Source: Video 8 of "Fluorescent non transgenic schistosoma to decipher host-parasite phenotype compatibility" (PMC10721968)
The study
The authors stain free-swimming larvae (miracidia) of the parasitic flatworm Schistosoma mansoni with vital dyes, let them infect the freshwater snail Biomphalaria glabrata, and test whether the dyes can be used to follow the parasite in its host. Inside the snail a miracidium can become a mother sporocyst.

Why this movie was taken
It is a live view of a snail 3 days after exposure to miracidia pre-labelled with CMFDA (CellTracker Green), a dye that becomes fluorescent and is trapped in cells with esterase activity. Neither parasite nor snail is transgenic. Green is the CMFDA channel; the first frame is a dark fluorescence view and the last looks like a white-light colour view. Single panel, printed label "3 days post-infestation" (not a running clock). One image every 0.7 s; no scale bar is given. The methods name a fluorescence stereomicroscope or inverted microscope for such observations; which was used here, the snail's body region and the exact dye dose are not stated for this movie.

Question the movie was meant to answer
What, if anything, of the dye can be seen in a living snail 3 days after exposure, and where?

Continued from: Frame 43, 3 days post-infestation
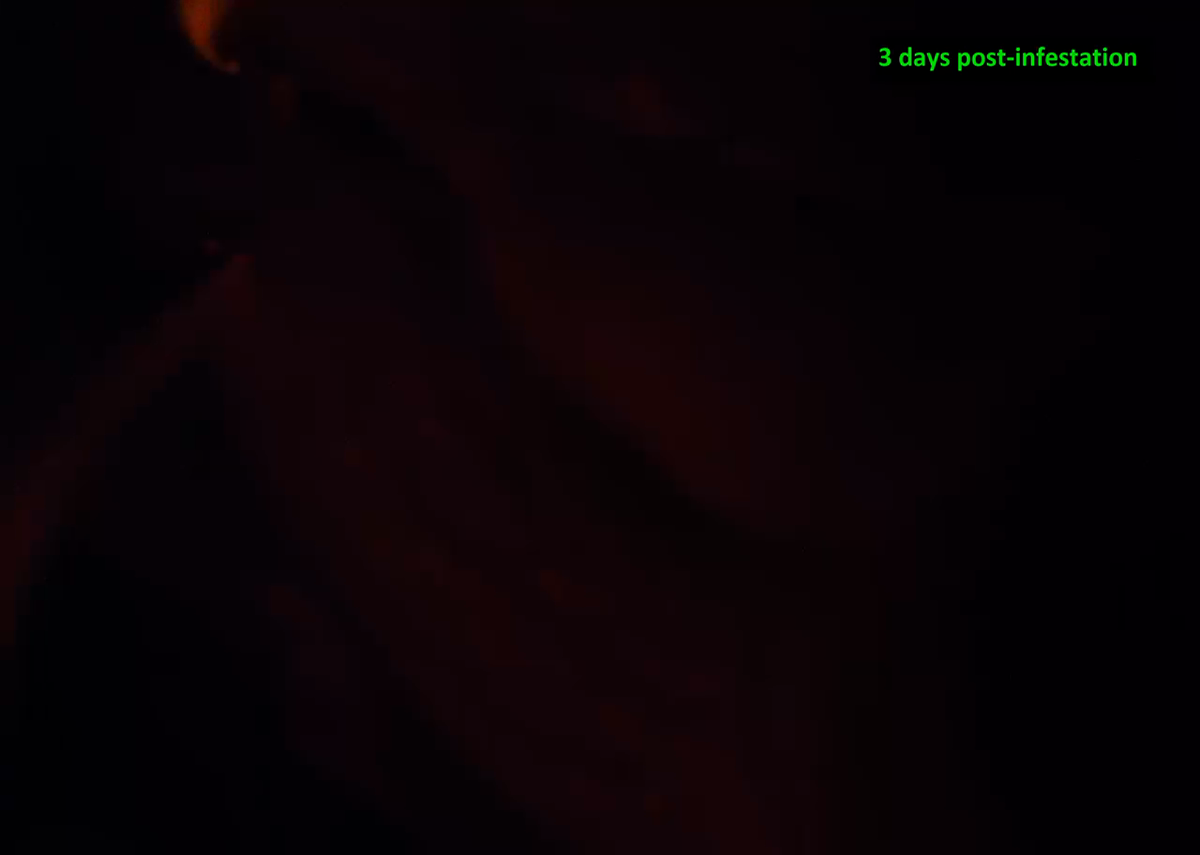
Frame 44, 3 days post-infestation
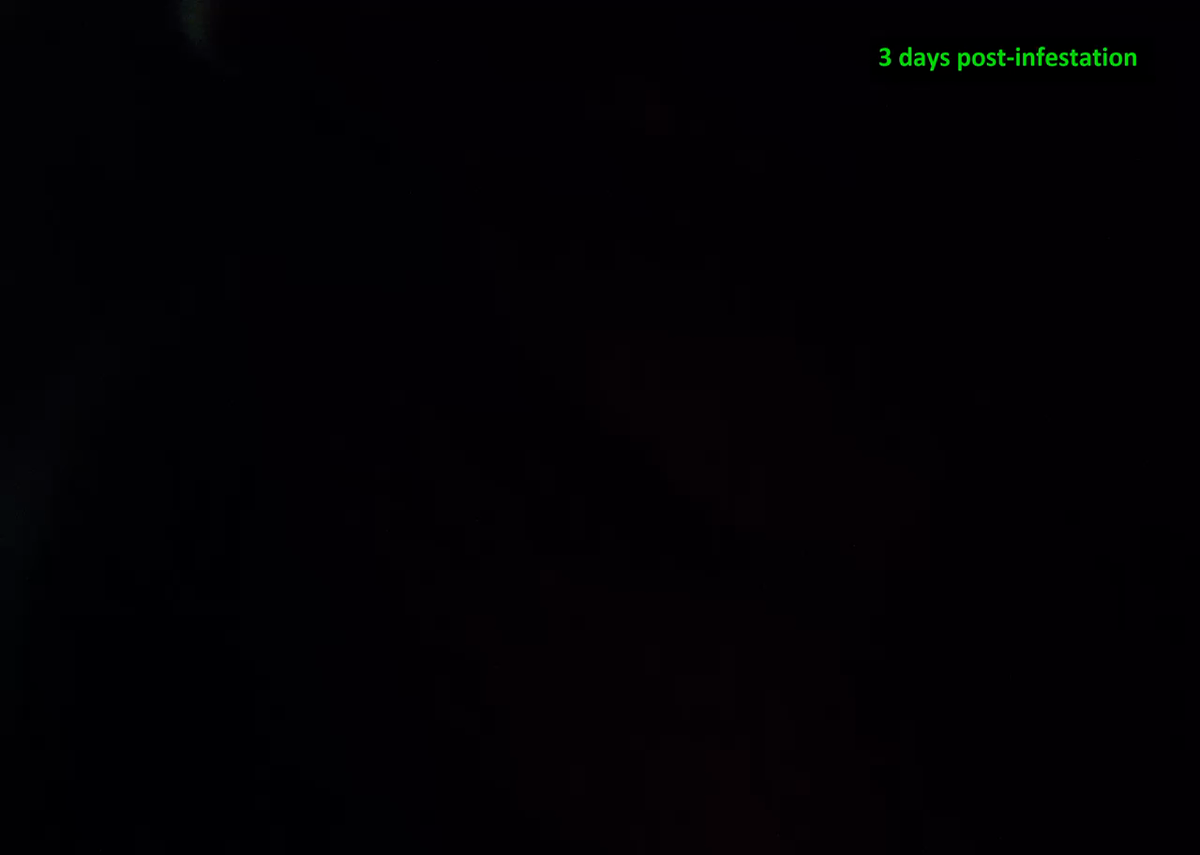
The snail is still carrying its tentacle slightly outward: its shaft lies a little beyond its last position, probably the end of the same swing, while the bright edge near its base and the crease between the body folds stay in place. The view is now so dark that small contractions elsewhere would be missed.

Further loss of light everywhere points to a continuing change of illumination or filters, not to any host or parasite response. No CMFDA-labelled body can be distinguished, so this moment says nothing about dye retention, sporocyst survival or encapsulation.

The spectral shift differs between tissues: the tentacle and bright edge now return relatively more short-wavelength light, while the thicker folds stay biased toward long wavelengths. An edge whose hue changes with the light is more likely scattering or reflecting it, which weakens autofluorescence as its explanation. Blood-rich folds absorbing short wavelengths through haemoglobin could explain their bias, but at this signal level that remains a guess.

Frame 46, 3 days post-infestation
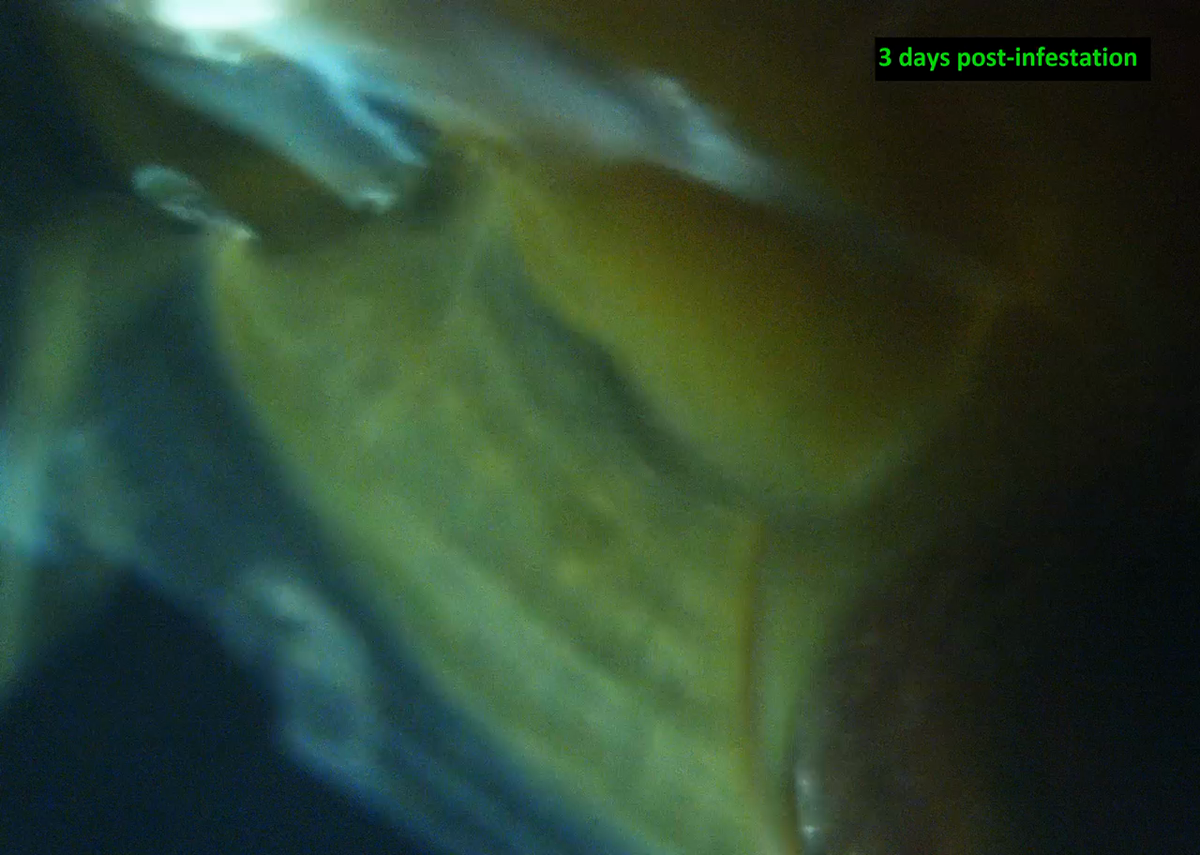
The snail's soft body is lit well enough to read as anatomy: a broad sheet with lengthwise folds lies across a crease from a rounded, denser lobe, much as the dim outlines suggested. This sudden brightening comes from the light source and not from any tissue response. The lengthwise folds probably reflect muscle and slack body wall in or near the head-foot, and the lobe's continued long-wavelength bias is compatible with haemoglobin-rich blood, although pigment or shell could also contribute. The edge beside the tentacle base now glares strongly, which supports a reflective surface such as shell lip or wet mantle margin over autofluorescence.

No parasite stands out. A few faint pale patches in the sheet are too diffuse to match to the earlier compact bodies, so those bodies owed their contrast to the CMFDA channel, although soft focus could hide small sporocysts. Overall, localised signal consistent with retained dye is detectable in living snail tissue at three days. Parasite identity, viability and encapsulation would need an unlabelled control and histology.

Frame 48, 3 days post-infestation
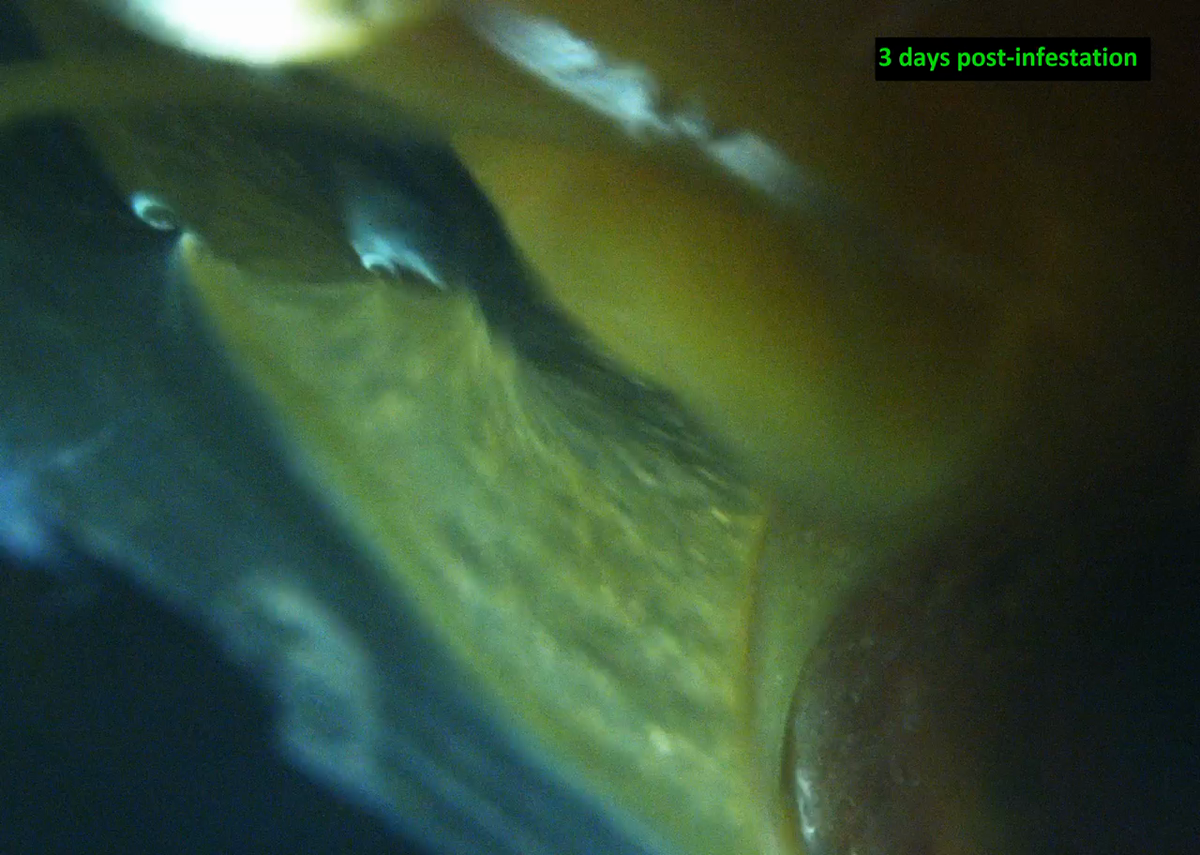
The snail is pulling its tissue sheet away from the rounded lobe. The sheet's inner corner retreats, and a dark cleft opens along the crease within about a second and a half, while the sheet's far end barely moves. Fine streaks now run toward that corner, as expected if muscle is putting the tissue under tension again. The tentacle leaves the side of the sheet, and a slender, blurred band appears beyond it, probably the same tentacle swung across.

Glare near the sheet's corners changes shape as the tissue moves, favouring reflection from a wet surface there over a fixed shell lip.

Sharper focus reveals mottling and small pale flecks in the sheet, so the broad folds I described were partly blur. None of the flecks can be matched to a CMFDA-labelled body. Parasites therefore remain inconspicuous in this light even in clearer tissue, though deeper sporocysts could still be hidden.

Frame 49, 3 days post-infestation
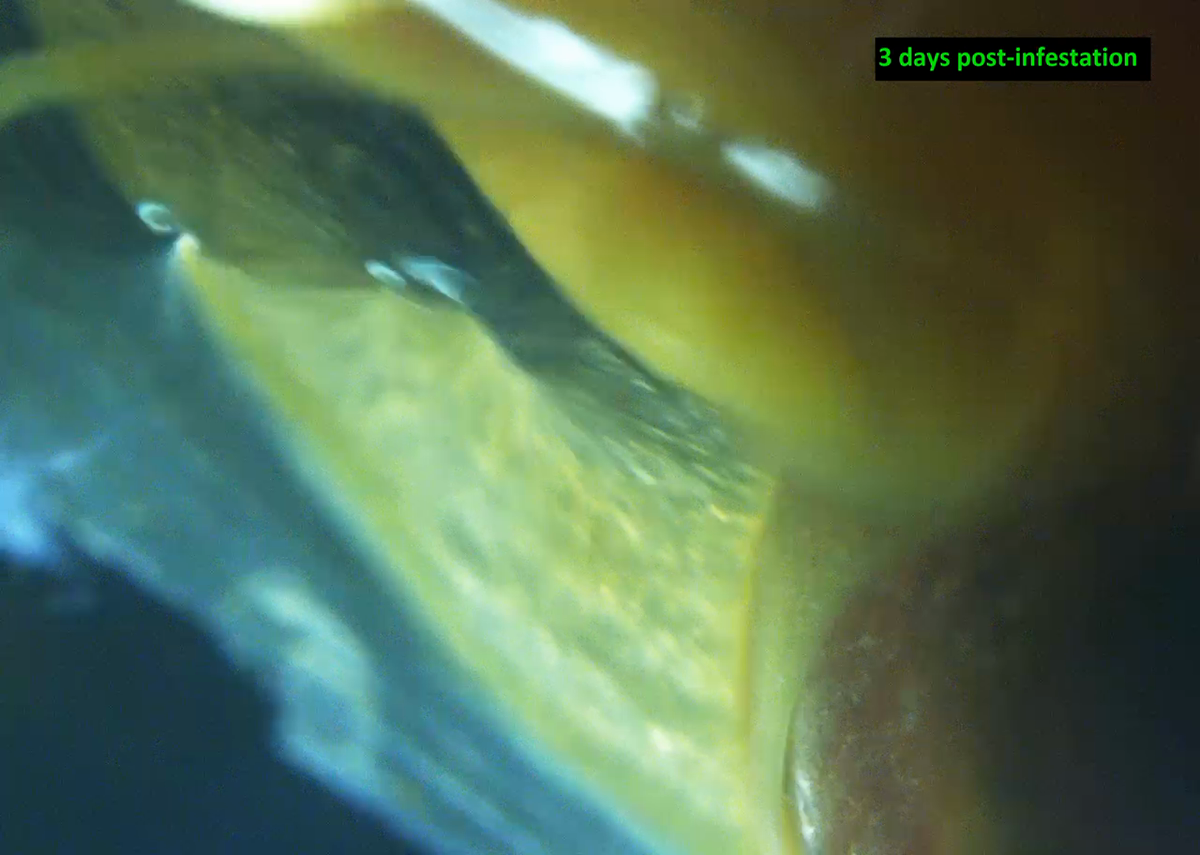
The snail is largely holding its pose, with small adjustments in the soft body. The tissue sheet's far end and its pale flecks stay put, while the streaks converging on its inner corner soften, perhaps because muscle tension there has eased slightly, although a focus change could do the same. The rounded lobe's edge shifts slightly, and the glare on the lobe and inner corner changes outline, as expected from wet, moving skin.

Brighter light throughout, including outside the tissue, means this gain is not a biological response. It reveals streaked, flecked tissue in the shade between sheet and lobe, so the "cleft" I described is at least partly a recessed fold rather than an open gap. The tentacle-like band still arches beyond the sheet.

The flecks brighten with their surroundings and cannot be matched to CMFDA-labelled bodies; many are probably host texture or pigment. Even well-lit tissue does not reveal identifiable sporocysts, so here the dye was what made the candidate parasites conspicuous. Their viability remains unknown.

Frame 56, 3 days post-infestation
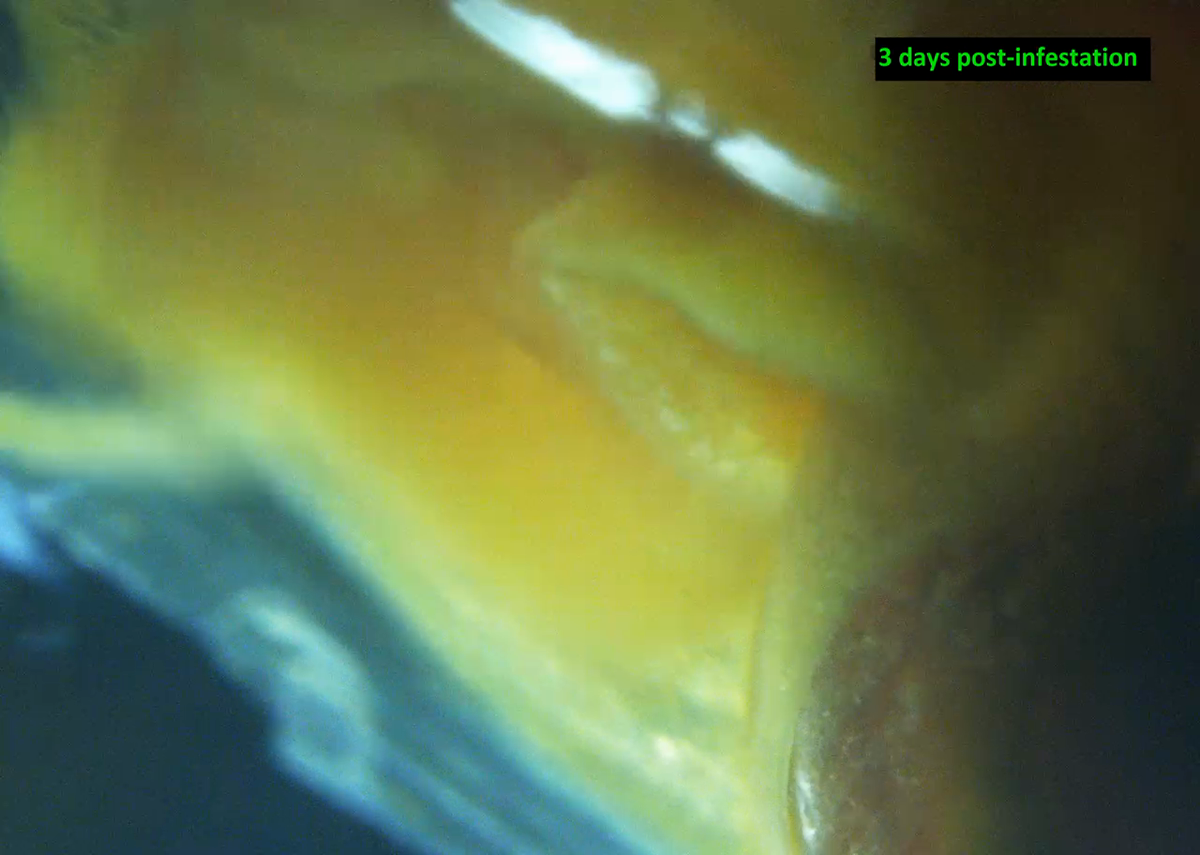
The snail is extending its rounded lobe across the tissue sheet, probably as haemolymph fills it and its muscles relax. First the sheet's pulled-up corners flatten and the shaded region merges with it, confirming a recessed fold and suggesting that tension was released. The lobe then advances over several seconds as a broad, smooth mass, hiding most of the sheet while the sheet's far end and the dark mottled region beside it stay put. This is local deformation, not stage movement.

The tentacle-like band shifts in the same direction as the advancing lobe, so both probably belong to the head-foot. The lobe's strong long-wavelength bias fits a thick, haemoglobin-rich blood space, though pigment could contribute.

A lip-like fold opens at the lobe's base, exposing pale flecks, but none can be matched to a CMFDA-labelled body. The lobe also buries tissue visible moments earlier, so the snail's posture alone could hide sporocysts without their dye being lost.

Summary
*Schistosoma mansoni* miracidia bore into *Biomphalaria glabrata* and, if they survive there, become mother sporocysts; dye loaded beforehand can travel in with them. The whole movie is at 3 days post-infestation, and its label gives no running time.

Early on, compact CMFDA-channel bodies lie against dim snail tissue, and pairs of them turn together through tens of degrees at fixed spacing. The wider view then reveals several on both sides of a crease. Through the middle, the snail reshapes its head-foot region: a fold carrying a row of bodies tilts one way and back by 20 to 25 degrees, ending as a rounded lobe; a sheet pulls taut and relaxes; and a tentacle sweeps in and out over about four seconds. The bodies largely travel with the tissue around them, like embedded passengers, and vanish when folded, covered or defocused; one near the margin is hidden by the sweeping tentacle more than once and returns each time. An uneven host brightening within about two seconds was probably added light. Later, illumination switches to white light and the bodies can no longer be identified. Finally the snail extends its rounded lobe across the sheet over several seconds, probably by haemolymph filling and muscle relaxation. No sporocyst growth, division or death was seen.

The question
Partly answered. Localised CMFDA-channel signal is visible in a living snail three days after exposure, in several compact bodies probably embedded in superficial tissue of the head-foot region. Other work also found dye-labelled larvae in the head-foot at four days (PMC6224180). The first frame shows bright elongated bodies, probably doubled by motion; the wider fluorescence view shows their scatter best; and the taut-sheet frame shows a few still visible against brighter host glow. The white-light frames supply the anatomy but show no identifiable parasite.

Retained dye in sporocysts is the likeliest source. It does not show that they are alive: in sectioned tissue from the same study, an encapsulated parasite still glows with CMFDA beside an intact one. The movie cannot exclude autofluorescence or dye taken up by haemocytes, and it cannot establish parasite number, viability or encapsulation. Unexposed snails, snails given unlabelled miracidia, and histology would be needed.

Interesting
1. The streaked band fluoresces in the CMFDA channel and barely moves. It occupies the same place as the dark, mottled, glare-edged region in white light. It is therefore probably shell or tissue beneath shell, not the muscle I first proposed (moderate confidence). Spectral imaging of unexposed snails, with the shell removed in some, would test this.

2. The signal sources differ in shape: compact bodies, a spindle and slender paired profiles. They could be sporocysts seen from different angles, damaged parasites, or host material (low confidence). Confocal stacks followed by sectioning, with parasite-specific antibody or in situ probes and a haemocyte marker, could separate these.

3. Two bodies on the moving fold come about 40% closer within two seconds as their row tilts, so the snail's movement probably deforms the tissue around them repeatedly, although tilting out of view could account for some of this. I am fairly sure they are carried, but whether the strain affects the parasite or its encounters with haemocytes is a guess. Tracking bodies in active and anaesthetised snails, then comparing sporocyst growth and encapsulation in still and mobile tissues, would test it.

